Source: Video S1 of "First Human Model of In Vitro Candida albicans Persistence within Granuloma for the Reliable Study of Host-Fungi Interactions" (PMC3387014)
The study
The authors culture freshly isolated human peripheral blood mononuclear cells (PBMCs: monocytes and lymphocytes) with live Candida albicans, a yeast that can also grow as hyphae, to build a cell-culture model for studying how human immune cells and the fungus interact over days.

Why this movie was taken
To follow the co-culture continuously rather than at fixed time points. PBMCs from one healthy donor were infected with C. albicans (strain CAI4) carrying GFP under the ACT1 promoter, at a ratio of 200:1 (given as monocytes to yeast). Single panel: grey is bright-field, showing all cells; green is the GFP channel (488 nm excitation, 515 nm emission), intended to show the fungus. PBMCs carry no fluorescent label. Images were taken every 10 min over a 72 h incubation on a Leica DMI6000B. A clock is printed at lower right, from 00:00 to 001:15:50, probably days:hours:minutes (about 39 h 50 min), though the format is not stated. No scale is given.

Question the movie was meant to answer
How do the blood cells and the fungus behave and become arranged relative to each other over time, and where is the green signal?

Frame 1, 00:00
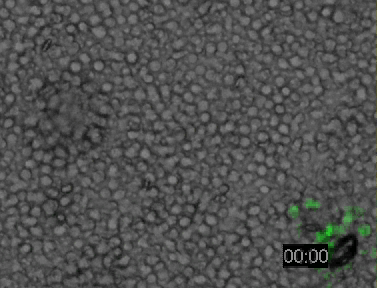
The culture brings resting human blood cells together with a fungus they normally meet as an invader. Most PBMCs are still round, separate and evenly spread in a near-confluent layer, but one loose, crowded patch without GFP already sits within it, so some cells have begun to group, or settled together, before recording starts. Most cells are probably lymphocytes, with monocytes among them, but bright-field alone cannot separate the types. No hyphae are visible.

From other work, monocytes recognise *C. albicans* wall β-glucans and mannans through receptors such as Dectin-1, engulf yeast and release cytokines that recruit and activate lymphocytes. The fungus can counter by germinating into hyphae too long to engulf, often within hours in warm, serum-containing medium. The experiment asks whether a large excess of immune cells can contain it over days. Because ACT1 drives GFP in both yeast and hyphae, the reporter should mark fungal cells whatever their form.

At 200 monocytes per yeast, and more PBMCs still, a field this size should hold very few fungi. The GFP-channel signal is confined to one corner, yet forms several bright patches, many of them round and about as wide as a PBMC, with no clear yeast outlines. They could be clumped fungus, phagocytes that have already taken up fungus, or autofluorescent debris; growth would favour fungus.

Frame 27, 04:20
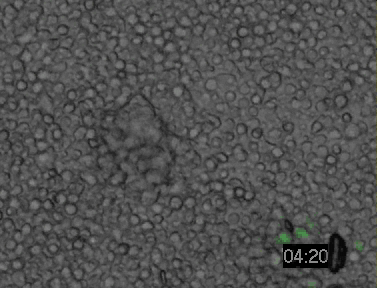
The loose PBMC cluster present at the start behaves as one motile, cohesive group. It travels roughly six cell spacings through the layer by 04:20, while the rest of the layer stays round and dispersed. It loosens and tightens along the way: it is hardest to distinguish around 02:00 and recovers a crowded mass by 04:10, but its footprint has not clearly shrunk since 00:00. A sharp rim on part of its border at 04:20 may be a passing change in shape or focus. Activated monocytes and lymphocytes can bind one another through integrins such as LFA-1 and ICAM-1, and that probably holds it together. It shows no detectable GFP, so either a fungus inside is too dim or out of focus, or soluble signals suffice.

The GFP-marked material splits. A bright group separates from the rest by 02:10, lies at the field corner through 04:00 and is out of view by 04:10, probably carried by motile cells. The dimmer remainder stays among crowded PBMCs that never settle into a lasting cluster, and shows no hyphal outgrowth. The sharp drop in signal at the end is therefore mainly departure from view, with part of the site hidden by the printed clock, and does not demonstrate killing.

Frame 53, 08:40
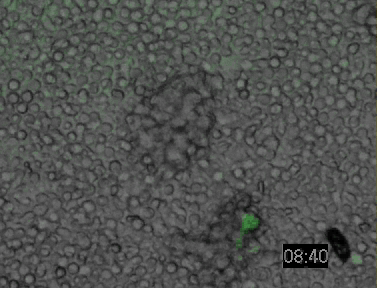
The PBMCs are now building a second aggregate around the GFP-marked material, the first clear link here between cell clustering and signal. The signal stays in scattered patches through about 05:50. Dark, crowded cells then gather around it, and by 08:40 they form a distinct mass with most of the signal drawn into one bright, compact body and a few smaller patches trailing from it. Monocytes probably bind or engulf the fungus and pull it together, while their chemokines and adhesion molecules recruit neighbours. This makes fungus more likely than inert debris, though the recovery of signal after its low at 04:30 could reflect growth, packing, focus or material emerging from behind the clock, and no hypha is resolvable.

Separate GFP-bright bodies, about the size of a PBMC or slightly larger, appear among cells away from this mass from 05:00 to about 06:30. They are probably phagocytes carrying fungus, so not all the marked material is gathered.

The first aggregate persists without distinct GFP, repeatedly loosening and tightening, so its cells probably remain motile. A faint haze appears from about 05:00 over the opposite side of the layer, far from the GFP patches, and is probably background rather than spreading fungus.

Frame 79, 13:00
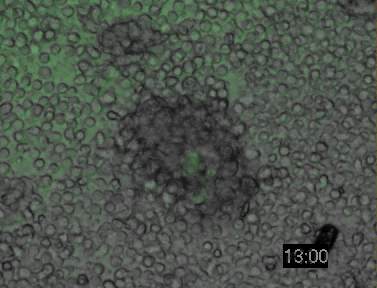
The PBMCs have joined their two aggregates into one, enclosing the GFP-marked material. The first aggregate and the GFP-bearing mass lean toward each other by 09:00 and are bridged by 09:10, within 30 minutes, with the GFP at the junction. Remodelling is slower: a separate lobe persists at 11:30, then is absorbed into a broad, rounded mass by 13:00. Motile cells probably pull the masses together, and shared adhesion favours rounding, as in other cohesive cell aggregates.

The GFP signal fades as the masses meet, is faintest around 11:10 and partly recovers by 13:00, when it lies inside the aggregate as broken patches. Overlying cells, defocus or fungal damage could each explain the dimming, but a partial recovery fits changing cover better than steady clearance. No hyphae emerge, which fits containment but does not prove it.

Another aggregate without distinct GFP appears nearby by about 11:30 and is compact by 13:00, so clustering may spread through soluble signals or unseen fungus. Gaps opening in the layer there suggest that cells are being recruited. The strengthening haze fills these gaps, still favouring background over fungal growth.

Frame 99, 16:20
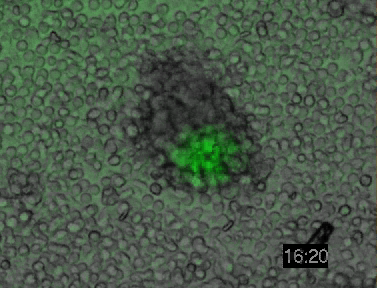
The PBMCs absorb their newest aggregate, and a bright GFP-marked zone then becomes visible at one end of the combined mass. The small aggregate loosens at 13:30 and is continuous with the main one by 14:00, again a fast fusion. The mass then reshapes into a tapered form, so its cells are probably still motile and cohesive.

The GFP signal stays faint and broken until 15:50, then rises more than 50-fold by 16:20 in the same end of the aggregate. *C. albicans* typically needs about an hour or more to double, so growth cannot explain this jump, and new ACT1-driven GFP would also be too slow. The surrounding haze does not brighten with it and the layer's sharpness does not change, which argues against a gain change or general refocusing. More likely, marked fungus moved out from beneath overlying cells; GFP released from quenching is another possibility, since EGFP dims in acid (PMC4207750) and fungal filamentation can rupture and neutralise macrophage phagosomes (PMC6134096). The earlier dimming was therefore not clearance. The signal forms clumps, some about PBMC-sized, so it may be fungus-loaded phagocytes or cells scattering light from fungus beneath, and its area overstates fungal mass. No hyphae are resolvable.

Another dark PBMC aggregate, without distinct GFP, sits at the field edge from about 14:50 and remains partly in view at 16:20, so clustering is not limited to the GFP-marked mass.

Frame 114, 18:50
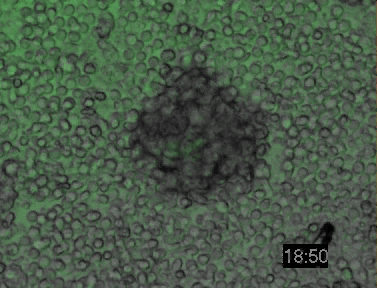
The PBMCs close over the GFP-marked end of the aggregate, so the fungal signal ends up deep inside it and almost disappears. The signal peaks at 16:30, has lost over a third by 17:10 while still at the aggregate's edge, and is down to about a third of its peak by 17:40. It then shifts inward. By 18:00 dark, packed cells lie on every side of it, and only faint central traces, a few percent of the peak, remain at 18:50. Meanwhile the mass broadens from its tapered form, probably because motile, adhesive cells rearrange around the fungus.

The surrounding haze persists, which argues against a general loss of sensitivity. Because dimming starts before the sideways shift, enclosure from the sides cannot be the whole explanation. Cells may first have covered the signal from above or below, or moved it out of focus. Acid quenching, or killing with GFP breakdown in phagosomes, could also contribute. The signal's earlier disappearance and return warns against reading the loss as clearance.

At 17:10 some GFP-bright units at the border are round and about PBMC-sized, suggesting phagocytes carrying fungus or blood cells scattering light from fungus beneath. No hyphae break out.

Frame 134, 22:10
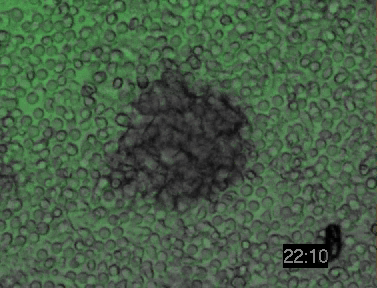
The PBMC aggregate now holds together as one mass with no distinct GFP signal. The last central traces are gone by 19:20 and do not return by 22:10, a more complete loss than the earlier dimming. Killing with GFP breakdown becomes more plausible, but dense overlying cells could still hide living fungus: even the strong surrounding haze barely registers over the aggregate. In other cultures, unchecked *C. albicans* would usually form extensive hyphae by this age. Here no clear hyphae emerge and the mass does not steadily enlarge, so fungal growth is probably restrained.

The aggregate's cells keep remodelling its border: they extend a blunt point by 20:00, draw it back, and form a notched, lobed outline by 22:10. Adhesion and motility probably remain in balance, without net spreading. The spaces between neighbouring PBMCs do not clearly widen; the strengthening haze simply makes them easier to see.

Round GFP-bright bodies, about PBMC-sized, come and go near the place where the first GFP patches lay, from about 19:40 to 20:40, and are brightest at 20:30. They are probably phagocytes carrying fungus, though rounded cells can also focus the haze, so confinement to the aggregate may not be complete.

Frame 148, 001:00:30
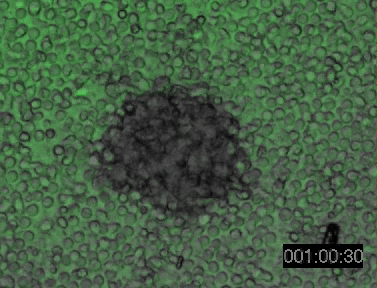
The PBMC aggregate rounds up and takes in another small group of cells. A loose cluster near the edge of the layer at 22:30 tightens as it moves inward by 23:00, touches the aggregate by 23:20 and is no longer separate by 23:40. Meanwhile the notched, lobed border smooths by 23:20, and the mass later broadens on the side where the cluster joined. Chemokines may guide the cells inward, with adhesion then holding them; recruitment therefore probably continues a day into infection. The newcomers carry no distinct GFP, so clustering does not seem to require detectable fungus in each group.

The aggregate still shows no internal GFP signal. Prolonged loss fits fungal killing or suppression, but burial remains possible. One bright body beside it at 00:30 is about PBMC-sized and only slightly brighter than many pale cells nearby, so it may be a fungus-carrying phagocyte or a rounded cell focusing the haze. Clearance cannot be assumed, but this body is weak evidence of escaped fungus. Brief dark rods among the PBMCs lack distinct GFP; they could be edge-on red cells or debris, and do not establish hyphal growth.

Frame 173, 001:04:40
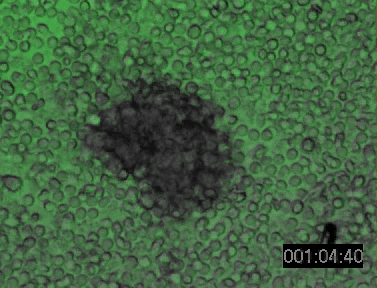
The PBMC aggregate stays cohesive but keeps remodelling, with no sign that fungus is breaking out. Its rounded mass becomes broader at the base between 01:50 and 03:20. A side lobe then projects from it, leaving a notch in the border by 03:50; the notch is shallower at 04:10 and deep again by 04:40. The overall footprint changes little, so resident cells are probably crawling and exchanging adhesions, with little net recruitment. A few loosely grouped cells beside the aggregate at 01:10 do not form a lasting cluster.

The aggregate's interior still shows no distinct GFP, about nine hours after the last traces faded, and no hyphae emerge. Sustained suppression or killing fits better with time, although the dense cells could still conceal viable fungus.

Round bright bodies lie near the aggregate at 03:20, and one touches its border at 04:40. They are about PBMC-sized, and some look pale as well, so they may be fungus-carrying phagocytes or rounded cells focusing the background haze.

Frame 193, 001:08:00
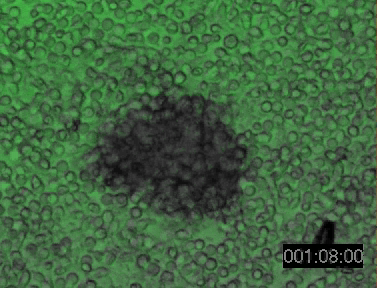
The PBMC aggregate keeps reshaping as one cohesive body, and its cells fill, reopen and again close the notch seen at 04:40. Loosely packed cells occupy most of the notch by 05:30, but the border is concave again by 06:20, with a pointed corner. Cells then fill it by 06:50, and the mass is a broad, rounded oval by 08:00. Filling and reopening within about an hour is too quick for cell division to explain, so resident cells are probably crawling and exchanging adhesions. The footprint stays similar, which suggests little net recruitment. A cell-poor gap opens beside the refilled border by 07:30; nearby PBMCs may have joined the mass or been displaced by it. Loose cells at the opposite border never tighten into a separate cluster.

The interior still shows no distinct GFP more than twelve hours after the last traces faded, and no hyphae emerge. Continued growth to the border should have shown through such rearrangement, so growth is probably restrained. The haze is only a few percent as bright over the aggregate as over the layer, however, so its cells either screen light well or displace the source, and buried living fungus remains possible.

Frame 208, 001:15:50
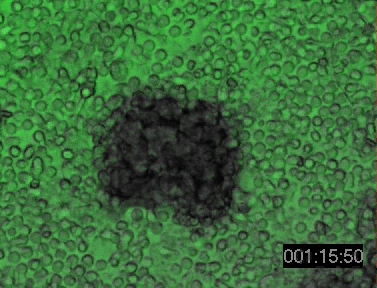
The PBMC aggregate stays cohesive and ends darker, while its border keeps remodelling. Cells indent the base by 08:50, draw one side into a blunt point by 09:20 and pull most of it back by 09:40, fast changes that again suggest crawling and adhesion exchange. By 10:20 the mass is a smooth, rounded dome. By 15:50 it is block-like with a concave base and a similar footprint. No view covers 10:20 to 15:50, so that route is unknown. The aggregate's interior darkens by about a fifth over the gap, far more than the surrounding layer, so tighter packing or cell piling is likely, although sharper focus across the final view probably contributes.

Another crowded PBMC mass, without distinct GFP, lies at the field edge by 15:50, where none is visible at 10:20; it may have formed there or moved in. Clustering may therefore still be spreading.

The aggregate still shows no internal GFP about 20 hours after the last traces faded, and no hyphae escape. Together with the early gathering around GFP-marked material, this fits containment. Killing is possible but not shown: hidden or dormant yeast could remain, and in a sister study *C. albicans* later filamented out of such aggregates, by day 6 (PMC5203659). The brighter surrounding haze is not evidence of fungal spread.

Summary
Human PBMCs gather from a mostly dispersed layer into one cohesive aggregate that takes in GFP-marked material, probably *C. albicans*. Monocyte recognition of fungal wall sugars, chemokines and integrin adhesion probably drive this, but none is visible. A loose GFP-free patch present at 00:00 travels through the layer as a group, loosening and tightening. Part of the GFP-marked material leaves view by 04:10. Cells gather around the rest by 08:40, and the two masses bridge by 09:10. Other groups merge by 14:00 and 23:40, so recruitment continues for about a day. The GFP inside dims, rises more than 50-fold between 15:50 and 16:20, then falls from 16:30, before it shifts inward, and is gone by 19:20. Growth cannot explain the rise; unmasking or release from quenching could. The aggregate keeps reshaping at a nearly constant footprint, probably by crawling and adhesion exchange, and is darkest at 39 h 50 min. No hyphae are resolved, which fits restrained growth. Most PBMCs outside stay round and separate. Killing is not shown, because dense cells could hide living fungus.

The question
The movie answers this partly. It clearly shows PBMCs aggregating, fusing and remodelling (04:20, 09:10, 13:00, 14:00). Discrete GFP begins in patches near one corner, is gathered by PBMCs by 08:40, lies inside the aggregate at 13:00 and 18:50, and is undetected there at 001:04:40 and 001:15:50. Diffuse signal meanwhile rises between the surrounding cells and is weakest over the aggregate. The fungus itself is not resolved, so its identity, growth form and fate remain uncertain. No uninfected culture is shown; in a sister study, uninfected cultures formed no specific aggregates in six days (PMC5203659), which supports a fungal trigger. The movie ends well before 72 h. At six days, a companion movie shows GFP-marked yeast-like cells and filaments inside a granuloma, so fungus can persist in such aggregates.

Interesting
1. PBMCs group without detectable GFP, from 00:00 onward. Soluble signals, hidden fungus or cells settling together could explain this. The observation is firm, the cause open. Compare uninfected, killed-yeast and conditioned-medium cultures, with integrin blockade.

2. The diffuse signal rises steadily from about 05:00 to 001:15:50. It starts on the side opposite the GFP patches and is brightest in gaps. I favoured background, but out-of-focus fungus or released GFP remains possible. The rise is clear, assuming constant display scaling; its source is uncertain. Use raw intensities, GFP-negative fungus, cell-free medium and optical sections.

3. The GFP surge at 16:00 and its loss over three hours happen without matching change in haze, and the haze is nearly absent over the aggregate. Its cells may displace or optically screen the source. If they screen it, lost internal GFP says little about killing. I am moderately confident that this weakens the clearance reading. Section the aggregate in depth, add a GFP-independent wall stain, a pH-insensitive reporter and viability dye, then dissociate it and plate colonies.

